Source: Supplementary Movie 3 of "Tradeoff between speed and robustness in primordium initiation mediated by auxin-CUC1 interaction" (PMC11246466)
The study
The authors live-image young Arabidopsis flower buds (floral meristems) to ask how the places where sepals start are set. They compare wild type with plants altered in DRMY1 or in the boundary transcription factor CUC1, and follow signaling by the plant hormone auxin.

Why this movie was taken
It is the wild-type (WT) reference for a set of matching movies of other genotypes. One bud on a dissected inflorescence, kept in culture medium, was imaged by confocal microscopy. Left panel: DR5::3xVENUS-N7 alone (cyan), a nuclear reporter of auxin signaling, brighter where signaling is stronger. Right panel: the same DR5 signal merged with chlorophyll (magenta), which shows the shape of the tissue. Parts of neighboring tissue may also be in view. Time points are 6 h apart; the printed clock runs from -18 h to 60 h, with 0 h set at the beginning of floral stage 2. Scale bar 25 µm.

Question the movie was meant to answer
Where in a wild-type bud is auxin signaling seen, and does its pattern change as the bud develops?

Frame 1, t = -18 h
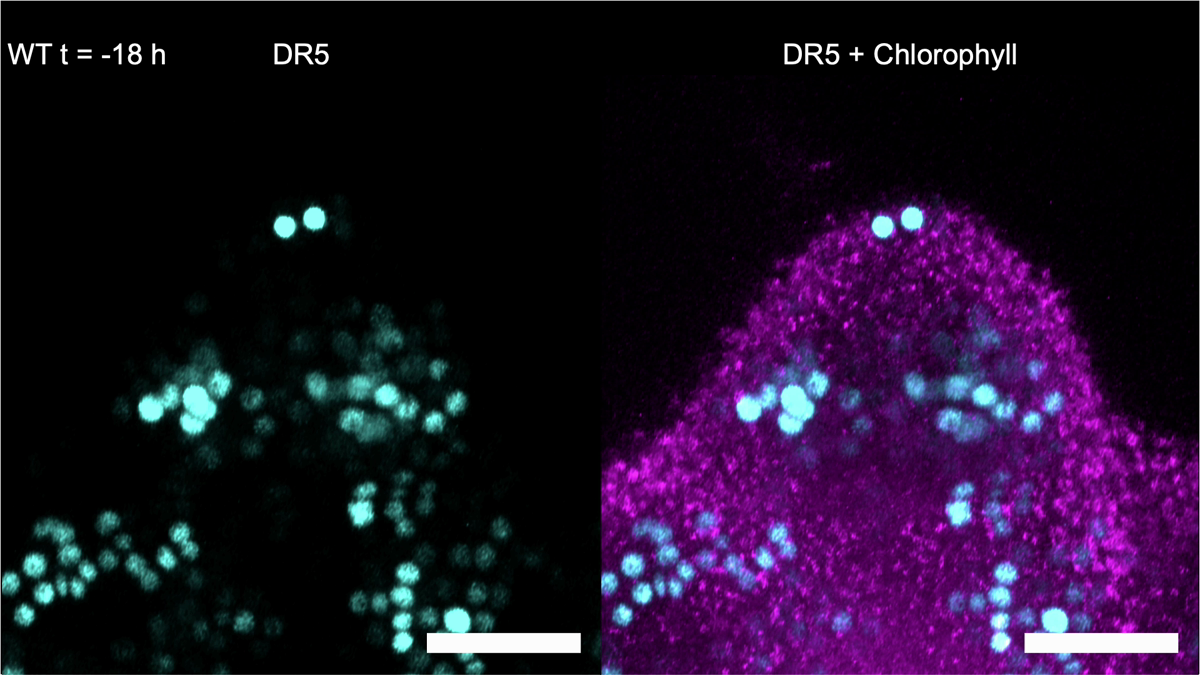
The young bud is a dome of dividing stem-cell descendants on the flank of the inflorescence meristem. Its periphery will normally produce four sepals: one outer (away from the inflorescence), one inner and two lateral. In other work on shoot meristems, PIN transporters move auxin from cell to cell toward convergence points, where high auxin signaling promotes outgrowth, while boundary genes such as CUC1 restrain growth between organs. DR5 is a synthetic auxin-responsive promoter, so nuclear VENUS reports transcriptional response rather than auxin itself, and a stable fluorescent protein can lag behind falling signaling. The movie asks whether these responses resolve into consistent sepal positions in wild type.

At 18 h before stage 2, the bud is a smooth bulge in the chlorophyll signal, with no sepal primordia visible, yet its auxin response is already patchy. Two adjacent cells at the tip, the bud's outer edge, respond strongly, two clusters respond on opposite sides of the bud, and most cells between them respond weakly or not at all. The paired clusters perhaps mark early lateral domains. The tip cells could belong to an outer sepal site or to the cryptic bract, a suppressed leaf beneath the flower where auxin perception is high in early stage 1 buds (PMC12092670). Stage 1 buds also carry random DR5 patches (PMC12092670), so these readings are provisional. Cell depth is hard to judge here, and some of the nuclei could be inner, provascular cells. Responding cells farther down belong to the bud base or neighboring tissue.

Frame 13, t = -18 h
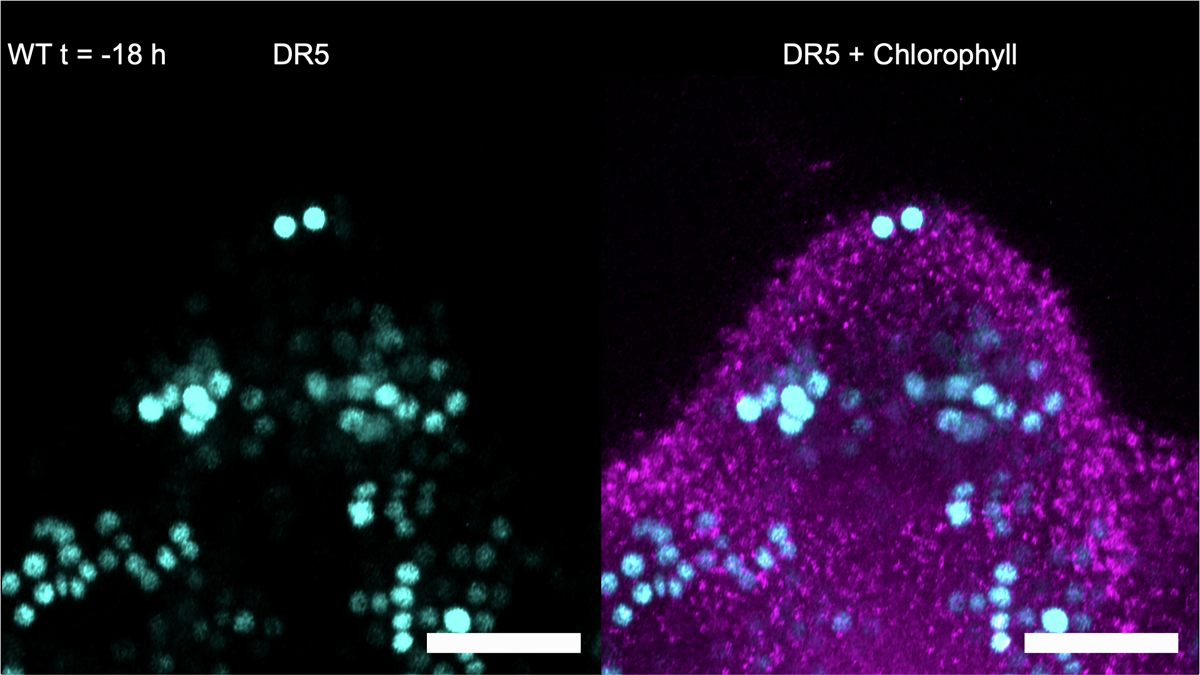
The bud has not advanced: the clock still reads -18 h, and the same nuclei carry the same DR5 levels in the same places, so this is the same time point shown again. The match therefore says nothing about whether these auxin responses are stable. The next time point, 6 h later, will be the first test. If the tip pair and the two side clusters mark incipient sepal sites, their cells should keep responding and probably recruit neighbours. If the early patchiness is transient, some of these cells should dim, though only as fast as existing VENUS is degraded or diluted by growth and division.

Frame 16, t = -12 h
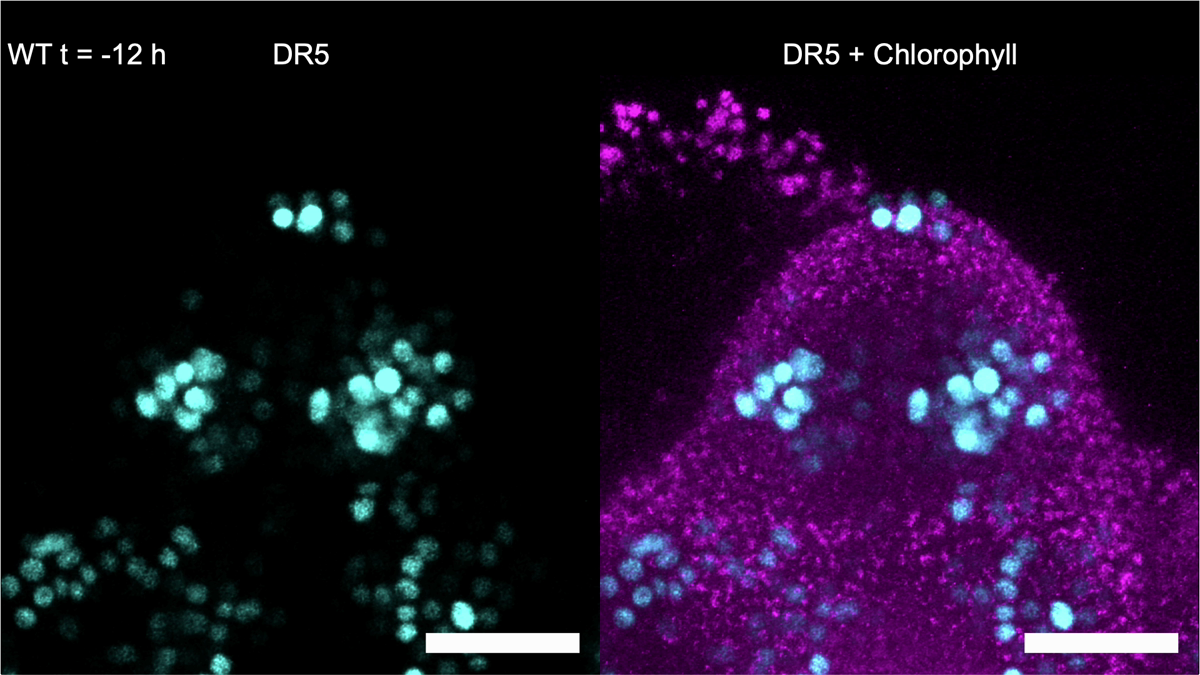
The bud's auxin response is persisting at the same three places, which fits early patterning but does not yet exclude random patchiness: stable VENUS could outlast 6 h, and random DR5 patches in stage 1 buds dissipate only gradually (PMC12092670). At the tip, the strongly responding pair now has several weaker neighbours. At least one lies inside the earlier bud outline and was nearly dark 6 h ago, so it has probably made new VENUS. Others sit on the outermost flank and may simply have come into view, as did the coarse chloroplasts beside the tip, which probably belong to a more mature neighbouring organ. One lateral cluster has strengthened in several cells, its total signal rising by over a quarter, while the other stays compact and more even in level, its brightest cells having dimmed.

Tissue below the bud dimmed by about a third, so the lateral gain is not a general brightening. For the same reason, the halving of the weak response between the clusters may partly be lower detection. Local accumulation would fit PIN-driven convergence, but auxin transport is not visible here. The dome is still smooth, so this patterning precedes visible sepal outgrowth.

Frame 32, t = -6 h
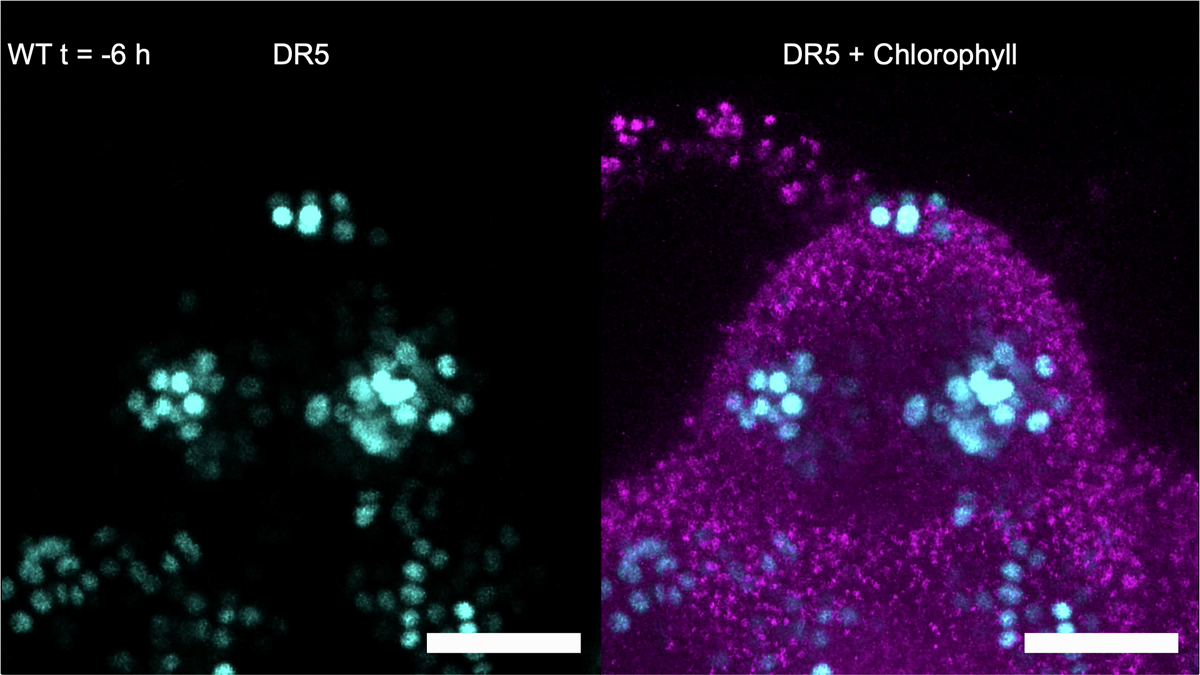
The bud is starting to mark itself off at its base while its three auxin-response sites hold their places. Its upper dome has hardly widened, staying about 57 µm across 20 µm below the tip, but nearer the base its outline has drawn in by a few micrometres. Its flanks therefore meet the tissue below at a slightly sharper angle, as expected of a meristem separating from the inflorescence as stage 2 approaches. No sepal bulge has appeared.

At the tip, the same strong pair and weaker neighbours persist without clear new recruits. The smaller lateral cluster now has more, smaller nuclei, several dimmer than before, including those at its outer edge. Cell division, sharing existing VENUS between daughters, would explain this, so the dimming need not mean weaker auxin signaling, although individual divisions cannot be traced across 6 h. The larger cluster has brightened at its centre, while its innermost cell, toward the middle of the bud, has dimmed. Local auxin transport could be focusing the response, but so could cell-intrinsic noise in DR5 expression, which dual-reporter work finds is a major source of the differences among cells in such buds (PMC12092670). The two sides thus keep matching positions without changing in step.

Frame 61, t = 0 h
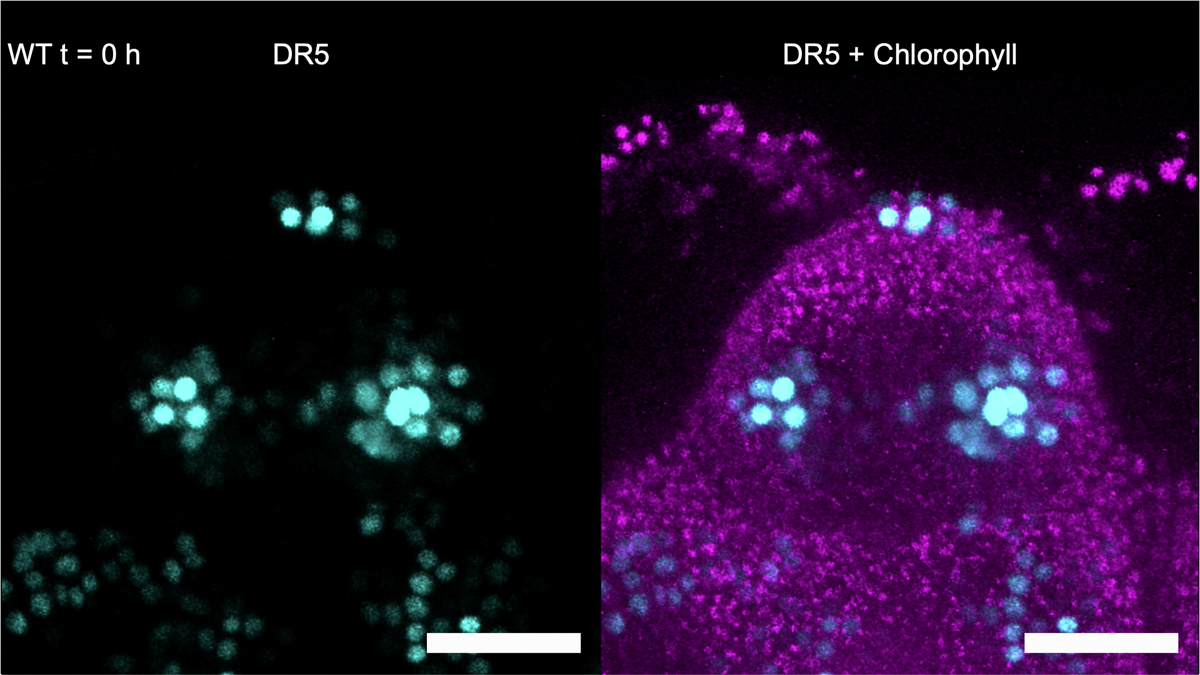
The bud enters stage 2, by the printed clock, with its auxin response sharpening within the existing sites rather than spreading to new ones. In the larger lateral cluster, a few central cells now respond most strongly, while nuclei around them, including those at the outer edge, have dimmed. The smaller cluster shows a milder version, with a bright core and weaker rim, so the two sides are now changing in step. Weak responders below the bud dimmed by about a third, so lower detection could explain some of the fading, but not the brighter core. Continued auxin convergence could produce this, as could cell-intrinsic noise in DR5 expression that favours a few cells; one reporter cannot separate the two.

Toward the middle of the bud, two smaller, fainter nuclei lie where one larger nucleus had been, probably after a division that shared its VENUS. The tip pair persists with little change. No comparable focus marks the expected inner sepal site, and the dome remains smooth, so three foci precede any visible sepal outgrowth.

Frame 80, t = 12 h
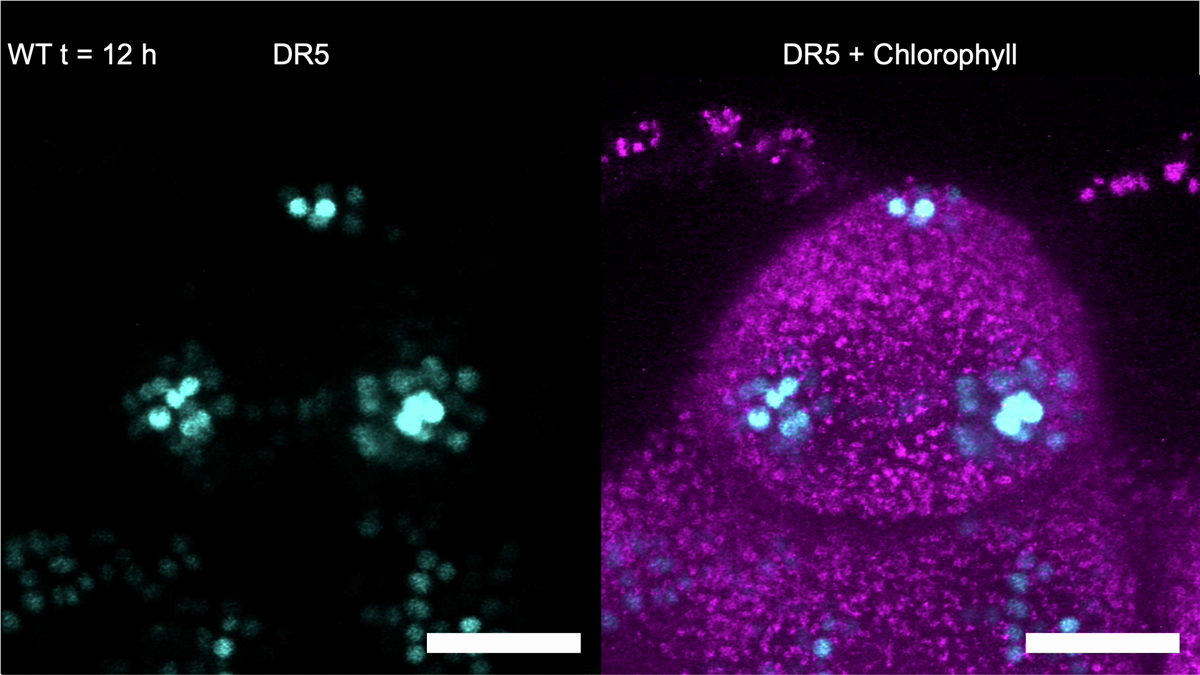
The bud is separating from the tissue behind it: a groove now runs along its inner side, giving the chlorophyll signal a nearly complete rounded outline. Slow growth in the groove and faster growth of the dome would produce this. Boundary genes usually restrain growth in such creases, but CUC1 alone is probably not required: a groove also forms by this clock time in the cuc1 bud of this movie set.

The auxin response keeps its three sites while their cells divide. In the smaller lateral cluster, one strongly responding nucleus has given way to a tight pair of smaller, still bright ones, probably daughters. A neighbour has dimmed and become mottled, perhaps also through division. In the larger cluster, the core stays strong as its rim fades, and a large rim nucleus has become two. The tip pair persists with fainter neighbours, and the weak cells between the lateral sites have nearly faded.

The inner margin is now exposed yet still has no strong DR5 focus, so the missing inner response was not simply hidden by the tissue behind. No distinct sepal bulge is visible.

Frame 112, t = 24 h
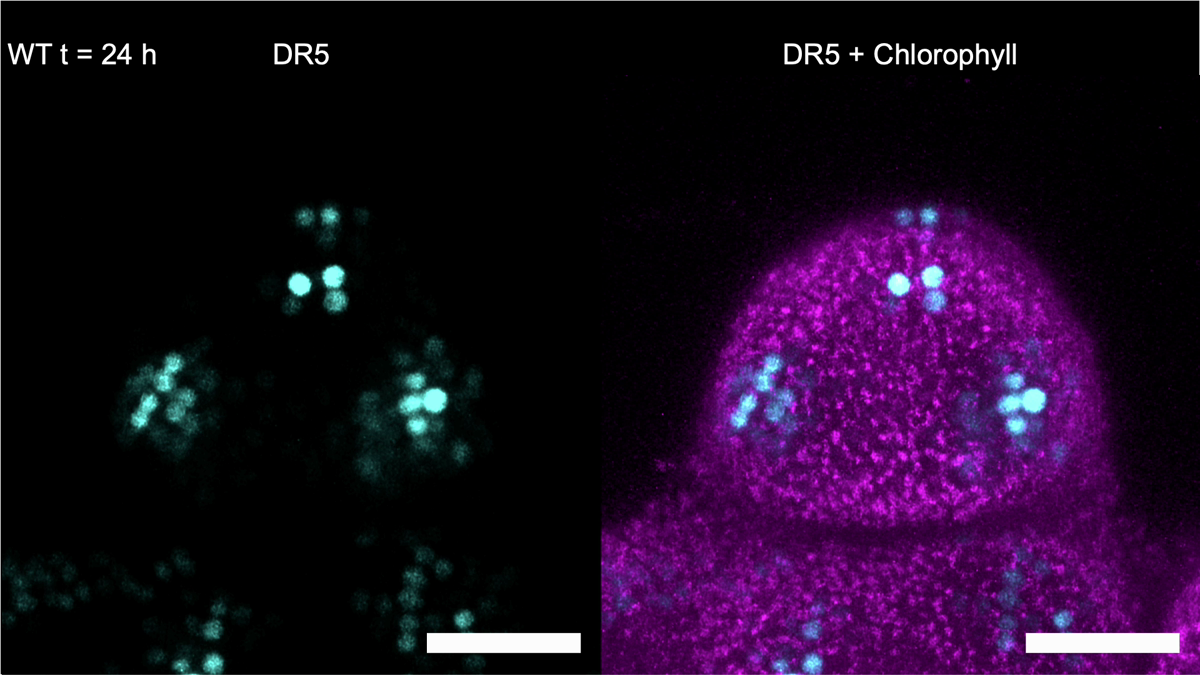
The bud has switched on a new, separate auxin-response focus on its outer side, between the old tip pair and the bud centre. One modest nucleus appeared there first, at 18 h; by 24 h two strong nuclei and a weaker neighbour occupy the site. The tip pair is still present but has dimmed, so these are newly responding cells rather than the old pair displaced. Rise from near-dark to strong within about 6-12 h implies rapid new VENUS synthesis, probably driven by local auxin convergence. This site now looks the better candidate for the outer sepal. The tip pair, lying outside it, may instead mark the suppressed (cryptic) bract, where auxin perception peaks early and before the sepal sites in other wild-type buds (PMC12092670). Its dimming may partly reflect a changed view, since the neighbouring organs beside the tip have also left the image.

In the smaller lateral cluster, another bright nucleus has become a pair, making a row of four dimmer nuclei, consistent with division diluting VENUS. The larger cluster's core has also weakened, except in one cell. The groove is sharper, but there is still no inner focus and no clear sepal bulge.

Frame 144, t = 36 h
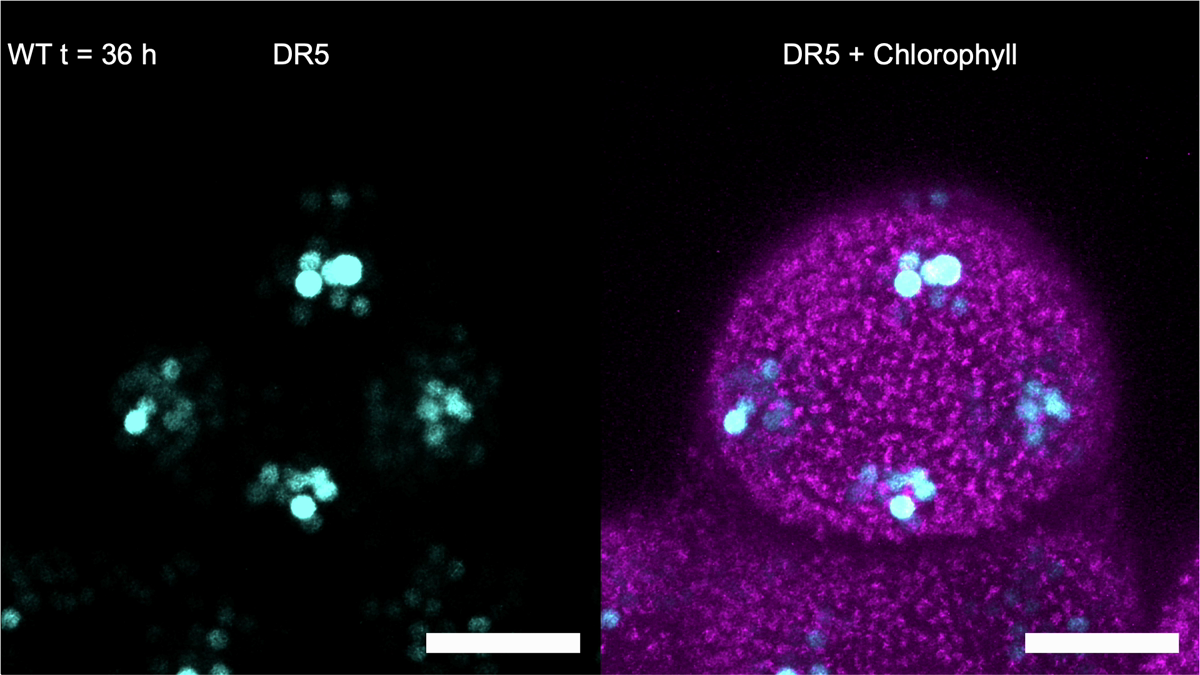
The bud has now completed a four-site auxin pattern by switching on the missing inner focus. One modest nucleus responded there at 30 h; by 36 h at least six nuclei do, one very strongly. A single cell could not divide into so many in 6 h, so neighbours must have been recruited, probably as auxin converged locally. With the outer and two lateral foci, the sites form a cross matching the expected sepal positions, arising in the order lateral, outer, inner.

The outer focus has intensified and gained cells, while a weaker neighbour has become two smaller nuclei, probably daughters. The tip pair keeps fading, which supports its separation from the outer sepal site. In the smaller lateral cluster, one cell has brightened sharply as most others fade, so response is refocusing there. The larger cluster's strongest cell dimmed by 30 h, and smaller nuclei now occupy its place, consistent with division. The bud is rounder, but no sepal bulge is clear.

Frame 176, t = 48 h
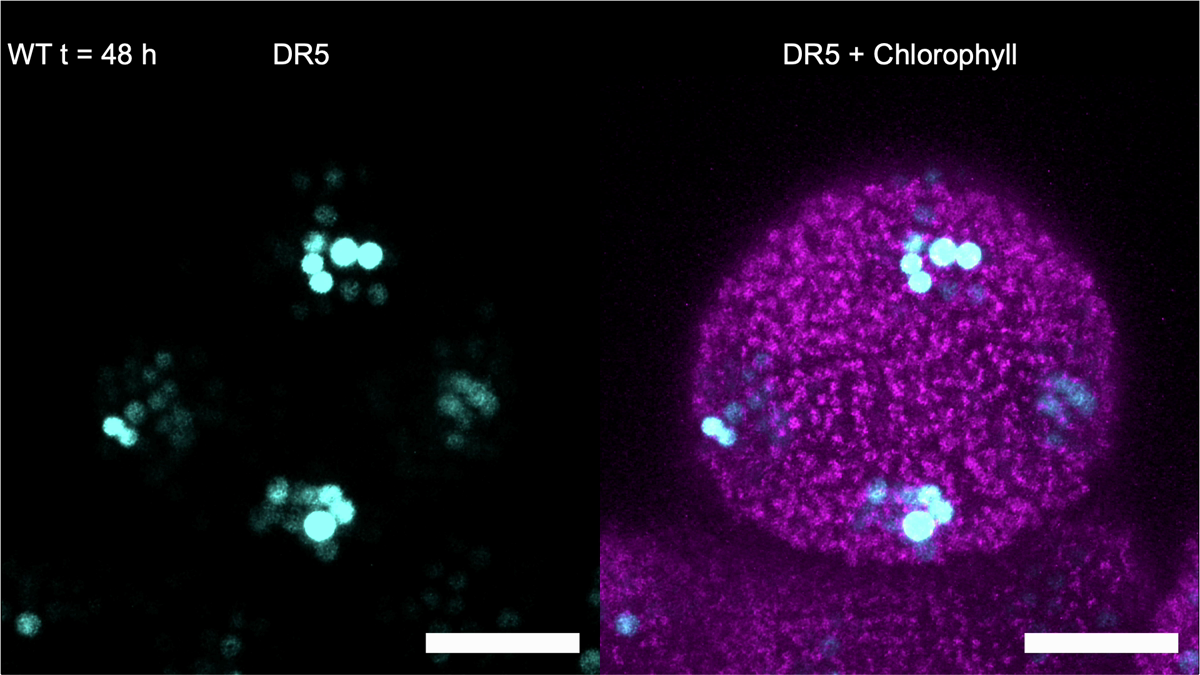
The bud is holding its four auxin-response sites in place as it grows. No new focus appears between them, although the outer-to-inner spacing has widened by roughly a fifth, so the cross is being maintained rather than re-patterned, probably by continued local auxin supply at each site.

Responding cells are also dividing. A strong nucleus in the outer focus and the lone strong one in the smaller lateral cluster were each still single at 42 h; each is replaced by a tight, smaller, bright pair by 48 h. Ongoing VENUS synthesis, or inheritance of stable VENUS, could keep daughters bright. The inner focus keeps one dominant cell and has gained few, if any, responders since 42 h, so its rapid recruitment has slowed.

The larger lateral cluster keeps dimming with no dominant cell, so the two lateral sites match in position but not in strength. Tilt of that flank as the bud rounds up could contribute. The inner margin now stands out more clearly over the groove, but no discrete sepal is distinguishable.

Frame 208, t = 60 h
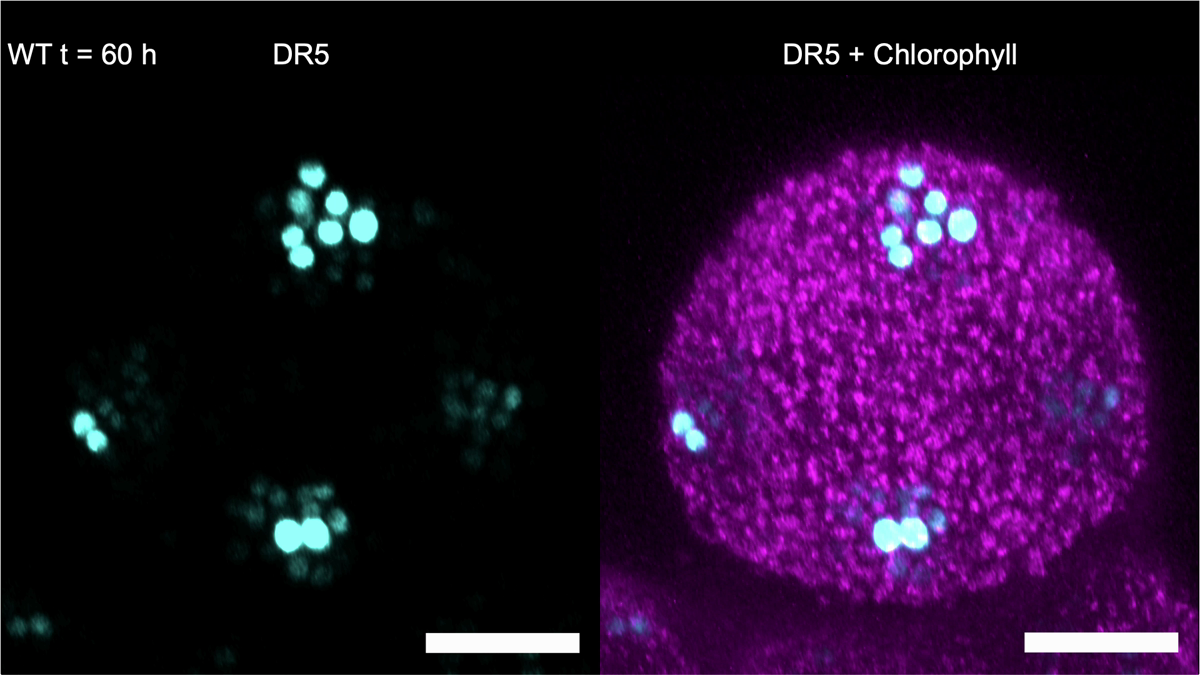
The bud keeps its four auxin-response sites while it grows about 14% wider, but the sites now differ in how the response changes. In the inner focus, the dominant cell was replaced by two bright nuclei by 54 h, most simply its daughters. Both are still strong at 60 h, while their neighbours have faded. They look somewhat larger, but the last image is smeared and both nuclei are saturated, so neither growth nor steady VENUS can be measured, and inherited protein remains a possible contributor.

The outer focus has gained strongly responding cells rather than narrowed. One large nucleus gave way to two smaller bright ones after 54 h, and a cell nearer the margin rose from faint to strong, so this site is recruiting outward; the old tip pair is no longer distinguishable. In the smaller lateral site, the bright pair persists at the margin as its neighbours fade. The larger lateral site keeps weakening, with one modest outermost cell now standing out.

Local auxin convergence probably sustains these maxima. Wild type thus ends with the four sites still at the expected sepal positions, though unequal in strength and with no discrete sepal bulge clear in this view.

